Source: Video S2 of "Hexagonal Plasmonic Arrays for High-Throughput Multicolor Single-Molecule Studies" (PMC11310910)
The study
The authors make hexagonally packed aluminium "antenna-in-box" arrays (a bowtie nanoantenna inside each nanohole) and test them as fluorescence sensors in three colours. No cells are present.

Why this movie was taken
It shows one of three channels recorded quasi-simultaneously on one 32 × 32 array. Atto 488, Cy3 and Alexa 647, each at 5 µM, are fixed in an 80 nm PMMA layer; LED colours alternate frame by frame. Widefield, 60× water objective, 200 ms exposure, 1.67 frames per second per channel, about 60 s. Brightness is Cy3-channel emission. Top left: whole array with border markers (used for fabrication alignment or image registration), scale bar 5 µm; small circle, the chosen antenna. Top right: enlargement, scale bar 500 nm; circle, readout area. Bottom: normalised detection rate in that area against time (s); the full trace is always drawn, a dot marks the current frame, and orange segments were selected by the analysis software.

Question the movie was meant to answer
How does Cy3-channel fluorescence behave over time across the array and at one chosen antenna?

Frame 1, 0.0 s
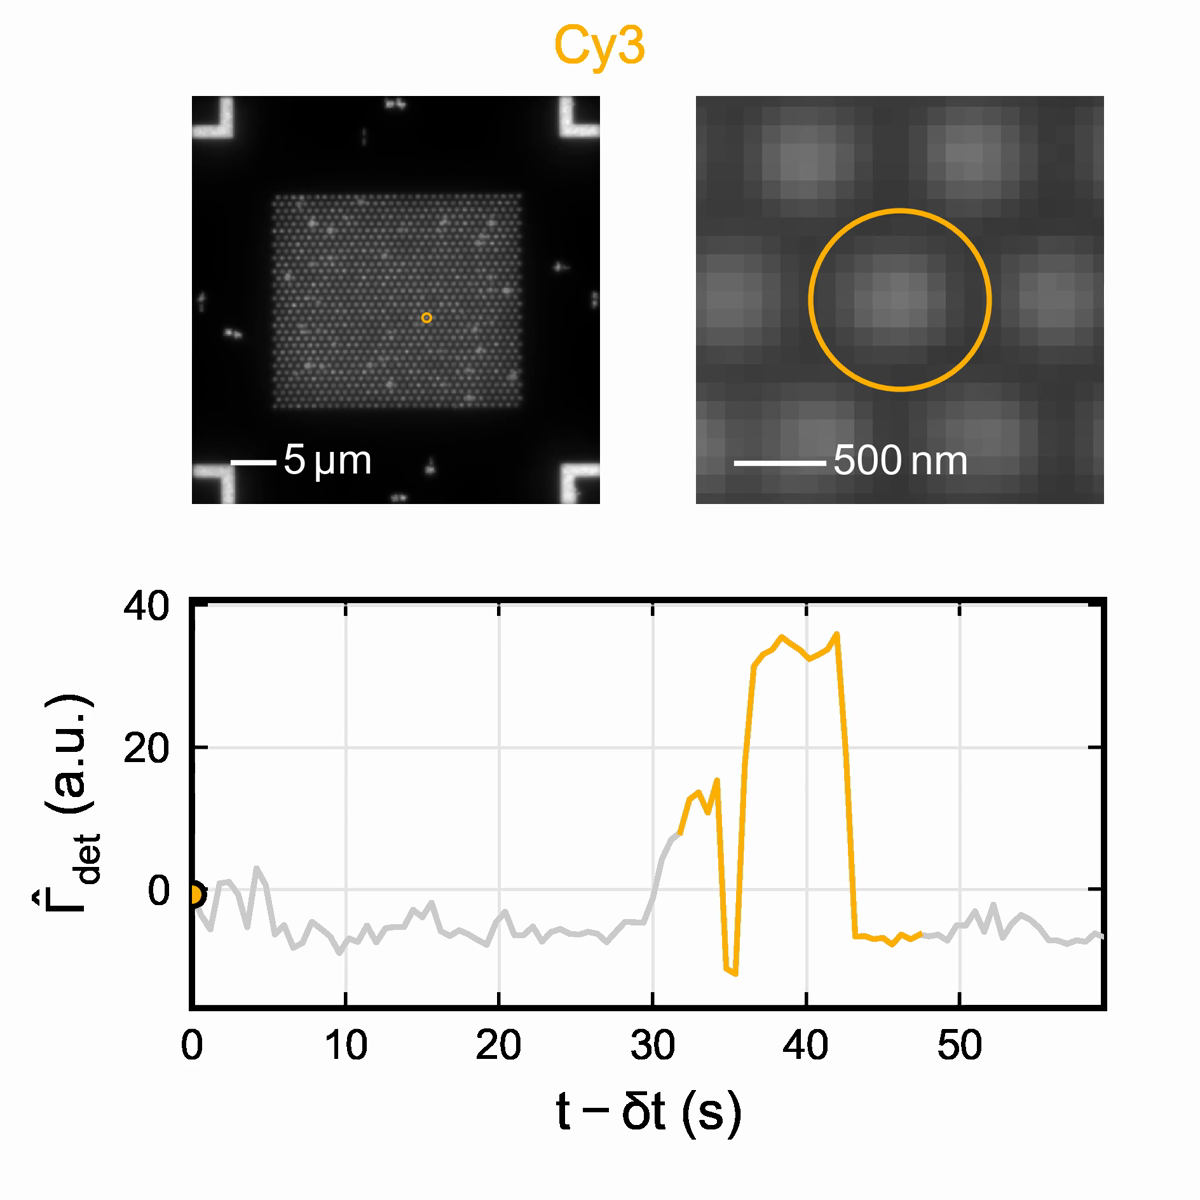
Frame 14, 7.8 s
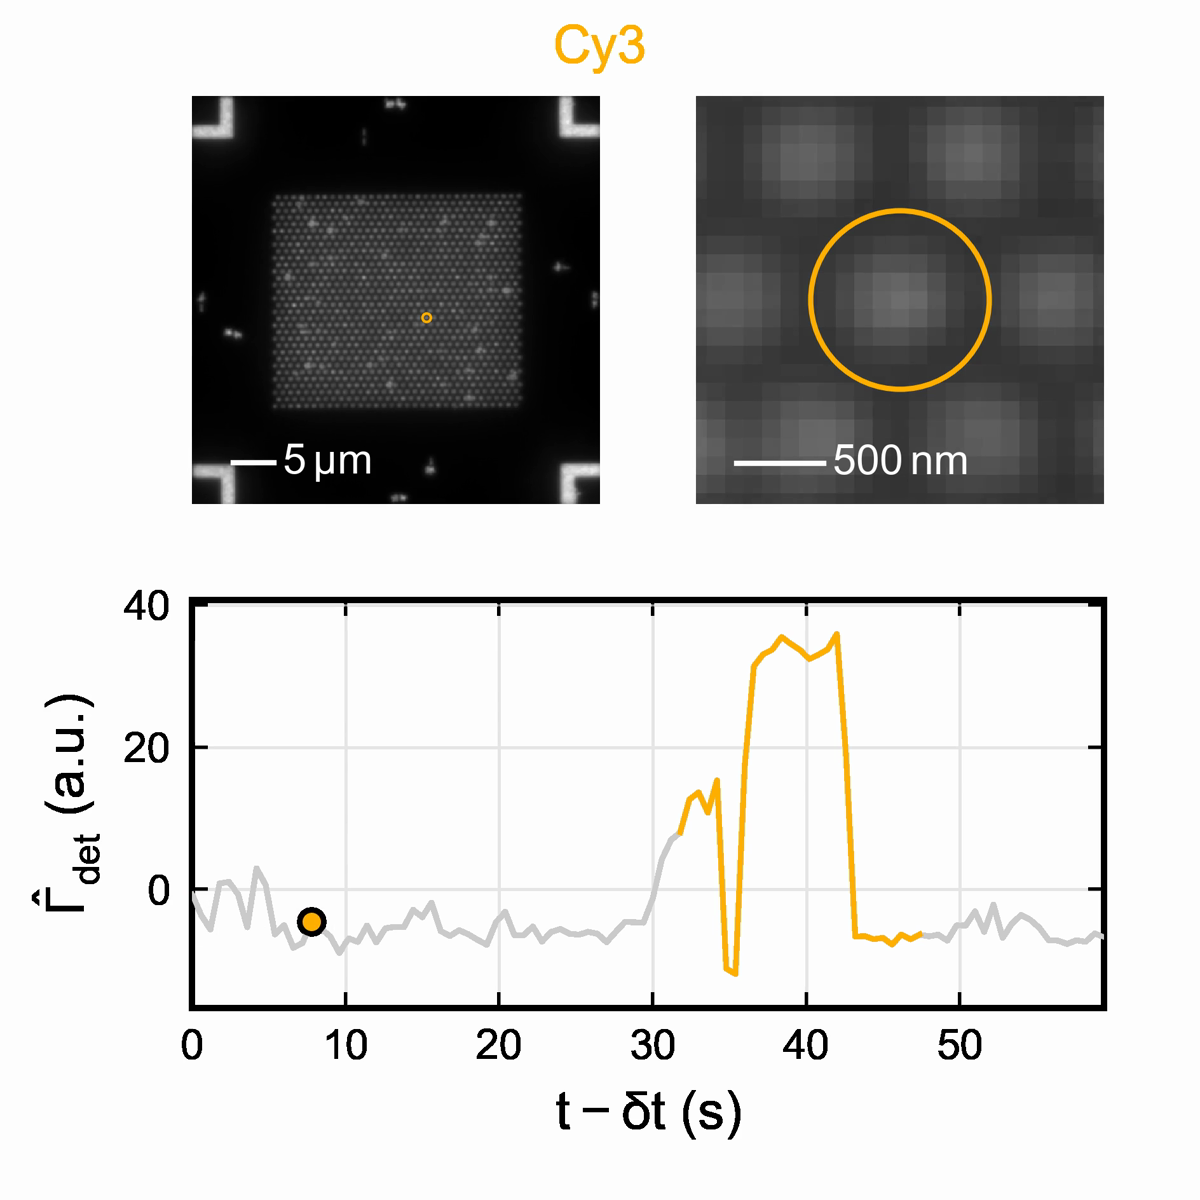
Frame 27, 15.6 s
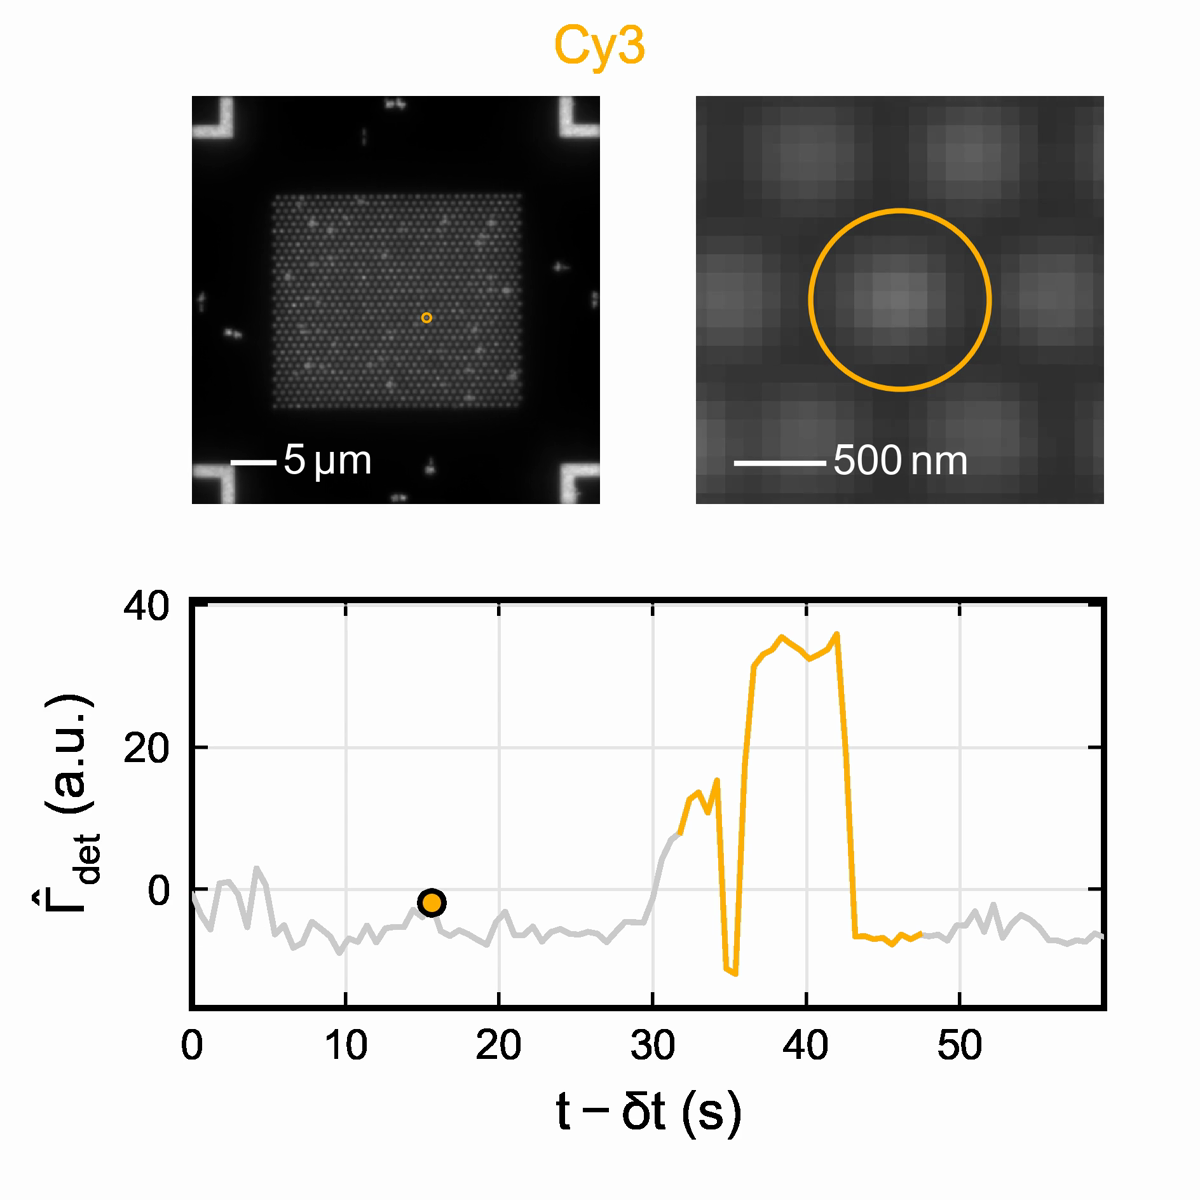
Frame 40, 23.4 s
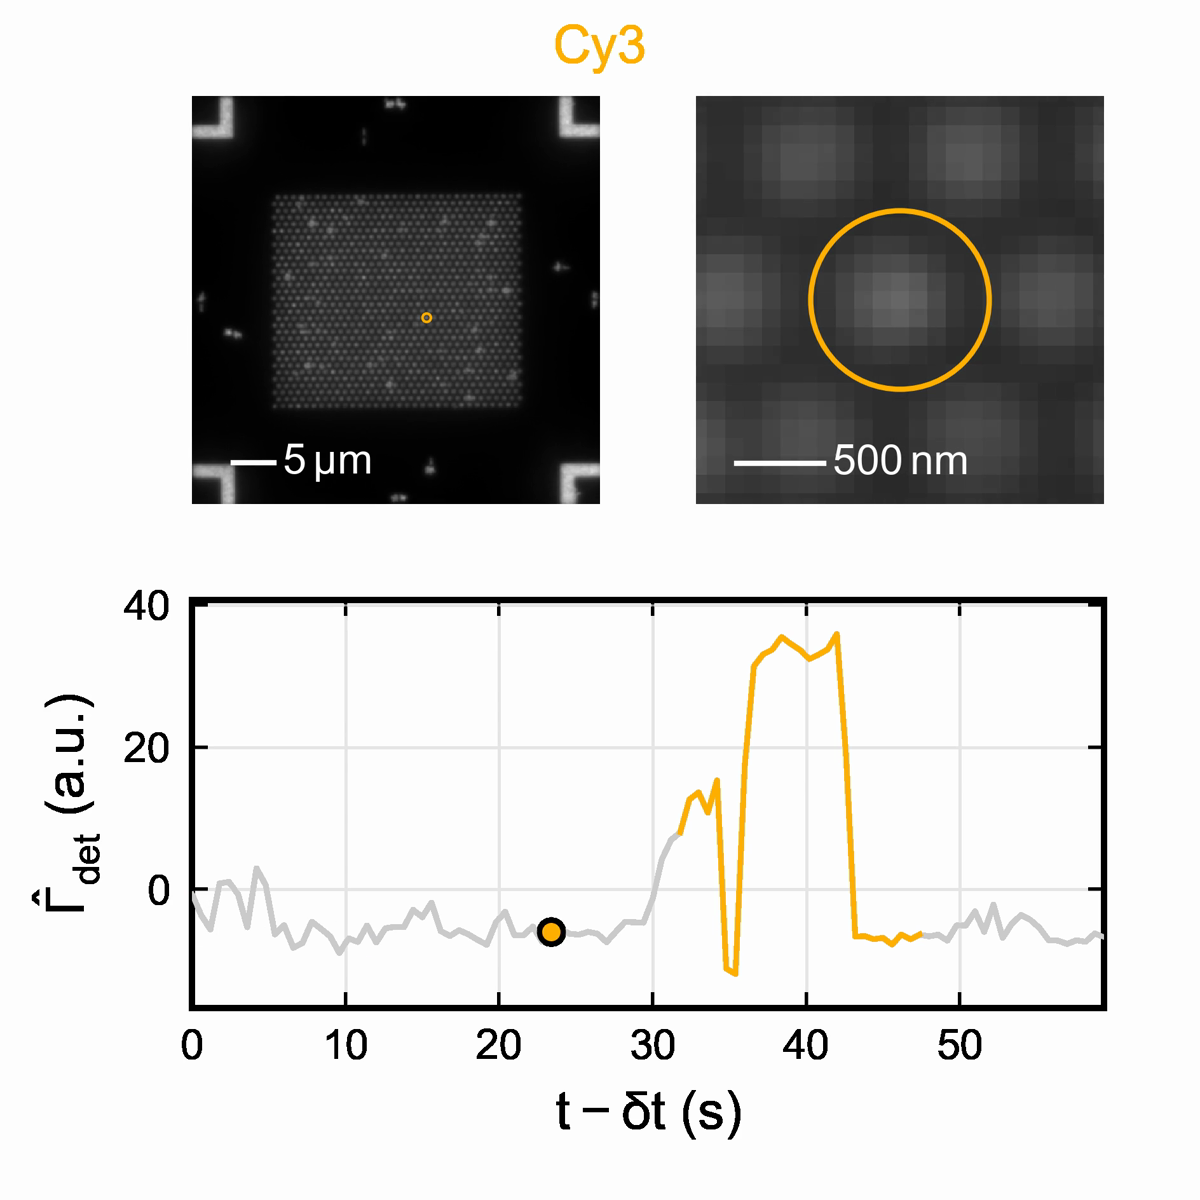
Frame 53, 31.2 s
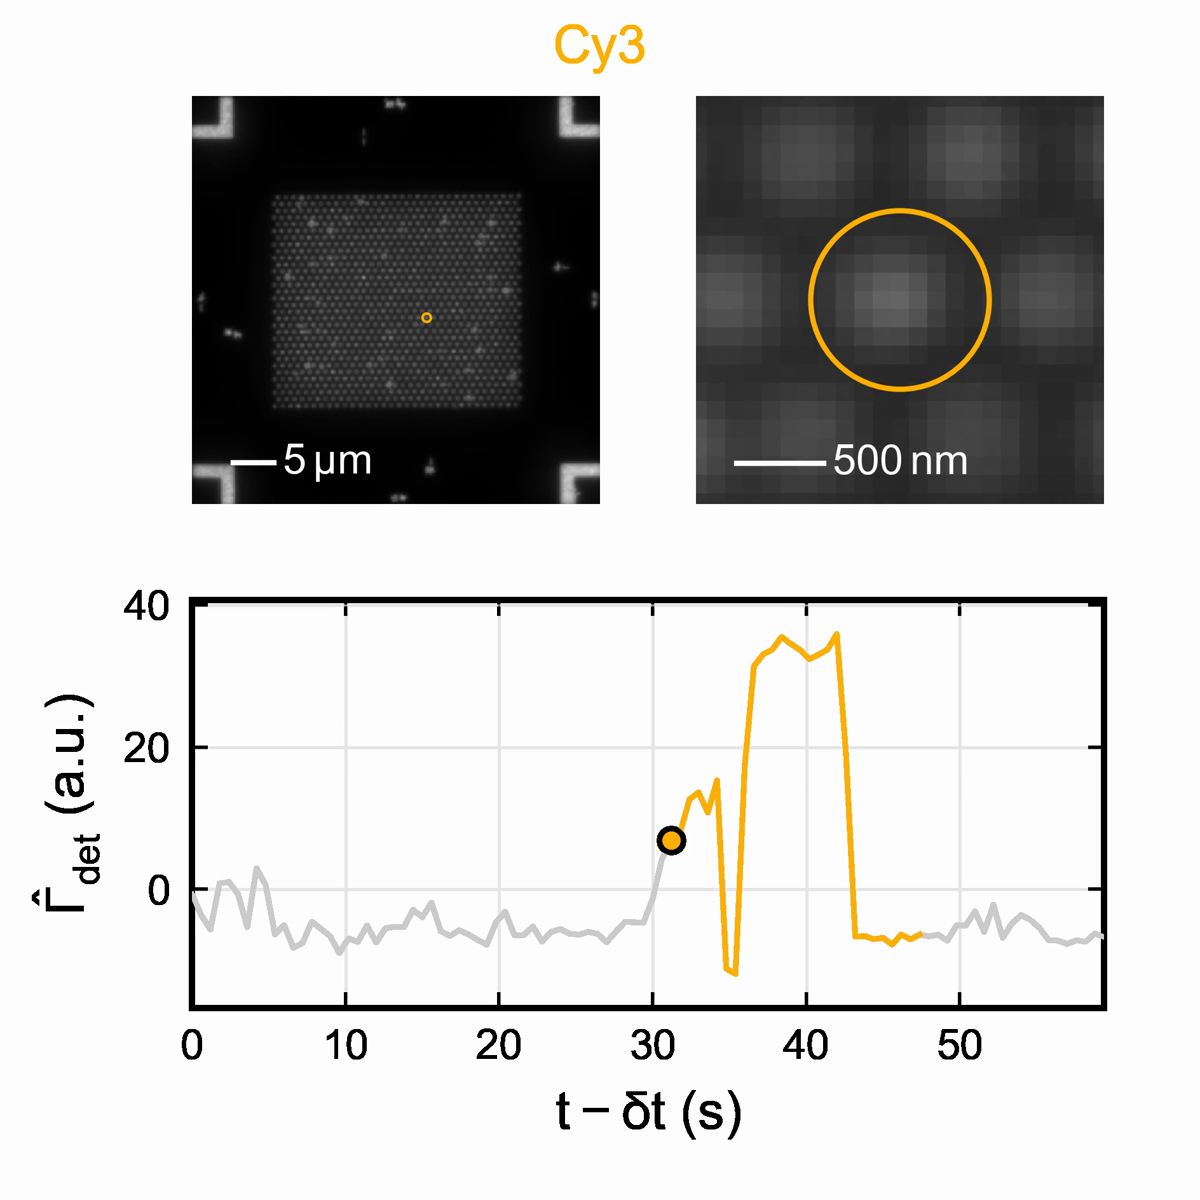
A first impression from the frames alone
An emitter was probably on from early in the movie, so the selected segment undercounts its on-time. Seen: the box equals or outshines its neighbours before 34 s, yet falls to 11-12% below them both in the brief dip and after 43.2 s. The trace nevertheless reads about -7 both before 28 s and after the loss. Seen: the selected segment runs only from about 31.8 to 47.4 s, roughly 5 s either side of the bright plateau, which looks like a padded window around a detected burst. Inference: the dye emitted for most of 42 s (about 14 s of its own LED light), not just for the selected burst. Dwell times, photon budgets and enhancement values drawn from segments chosen this way could be biased towards late, short events.

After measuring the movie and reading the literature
Emitter shone long before the marked burst
The chosen antenna glowed extra brightly for most of the first 42 seconds, but the software's background correction followed that glow and removed it, so only the last part stands out as a burst in the movie's graph.

Scope first: the main claim rests on one antenna in this movie; a hidden early emitter was also seen in 1 of 2 other movies. Whether one dye or two was responsible could not be tested, and the effect on the paper's histograms was not measured.

The plotted trace suggests an antenna that was quiet until about 28 s, brightened gradually, dipped and flared until 42 s. The pixels disagree. Relative to six neighbours the box averages 1.22 over the first 28 s, falls to the off level in the dip (0.98), reaches 1.39 on the plateau and ends at 1.01. The early excess is present with 4 of 4 references, from the first 5 s onward. It disappears in one frame interval, which slow bleaching of pooled dye would not do. Only 1 of 723 other sites has as large an early-to-late ratio, and no upward step precedes 33 s. The reader's main inference, an emitter already on, therefore holds. Its '11-12% below neighbours' depends on the neighbours chosen, and the early level is only about 75% of the plateau.

Subtracting the plotted trace from image brightness exposes the baseline: it falls by about 36 units between 29 and 36.6 s. Figure S7 draws that baseline riding on the bright state and then dropping; Figure 4b shows the raw trace. Our airPLS copy at lambda 2-3 matches the plotted trace (r up to 0.996). The gradual rise is thus made by the correction.

In the Alexa 647 movie the box is bright from the start and only 30-40 s is coloured, though there the corrected trace keeps much of the on-state. In the Atto 488 movie the emitter is off before and after a short burst.

The reader's consequence fails as stated. The coloured segment is a fixed analysis window, not an on-time, and the paper reports no measured dwell times or photon budgets. Could step heights be biased? The authors' 3 printed readings for long-lit antennas are close to the raw steps, which speaks against it. Our copy, however, shortens the step at 24 of 31 long-lit sites, against 0 of 31 without airPLS. The loss shrinks as lambda rises, lambda is unstated, and only 3 real sites were available as brief-event controls. This stays a possibility.

airPLS errors under broad features are known from Raman spectra (PMC12367207). What is left is a worked example in a single-molecule trace: a caution for users, not new photophysics.

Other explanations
1) Slowly bleaching pooled dye (0.04): predicts a smooth fall to the off level; the excess instead holds for 24 s and vanishes in one frame interval; 1 of 723 sites has as large an early/late ratio. 2) Two emitters, one off at 34.8 s and another on at 36 s (0.4): fits 19 versus 25; difference-image centroids were inconclusive, and no test in this movie can decide. The undercount still holds for the first. 3) True switch-on at 28-31 s (0.02): raw brightness does not rise. 4) Switch-on at about 5-12 s (0.1): six-neighbour excess is lower then (12.6-13.7), but the left/right reference gives 20-22 and the array 14-16, with no up-step. 5) Drift or focus (<0.02): the neighbours do not dip or step with the box.

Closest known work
PMC11310910 (opened): shows the raw trace and the baseline, does not comment on the absorbed on-state. PMC12367207 (opened, passages): nearest known effect; default airPLS gives piecewise-linear baselines and significant errors in broad-peak regions, in Raman spectra; what is left is the same failure for a long-lit emitter in a fluorescence time trace. PMC10173688 (opened, passages): same group's earlier antenna-in-box paper, same baseline method and automatic step height; the passages read do not discuss this. PMC7673028 and PMC8134948 (not opened, openings of abstracts only): trace classification and step detection.

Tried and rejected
The 11-12% figure (neighbour-dependent). Early dot tracking failed (13) or mis-tracked frames (16), replaced in 17 with bad frames dropped. Lambda 100 does not fit the authors' trace (r 0.54). Centroids for one dye or two: inconclusive (17). Our copy at lambda 2-3 gives 34 and 41 for the chosen antenna's rise and drop, against direct steps of 38.8 and 45.3, whereas the authors print 46 and 43, so the copy does not match their step readings exactly. Real-site brief-event comparison: only 3 sites. Raw 10-90% amplitudes without baseline are inflated by bleaching (8.5 with no emitter). Searches 21-24, 29, 30, 34, 35 found no paper on this effect in single-molecule traces; the search covers titles and abstracts only.

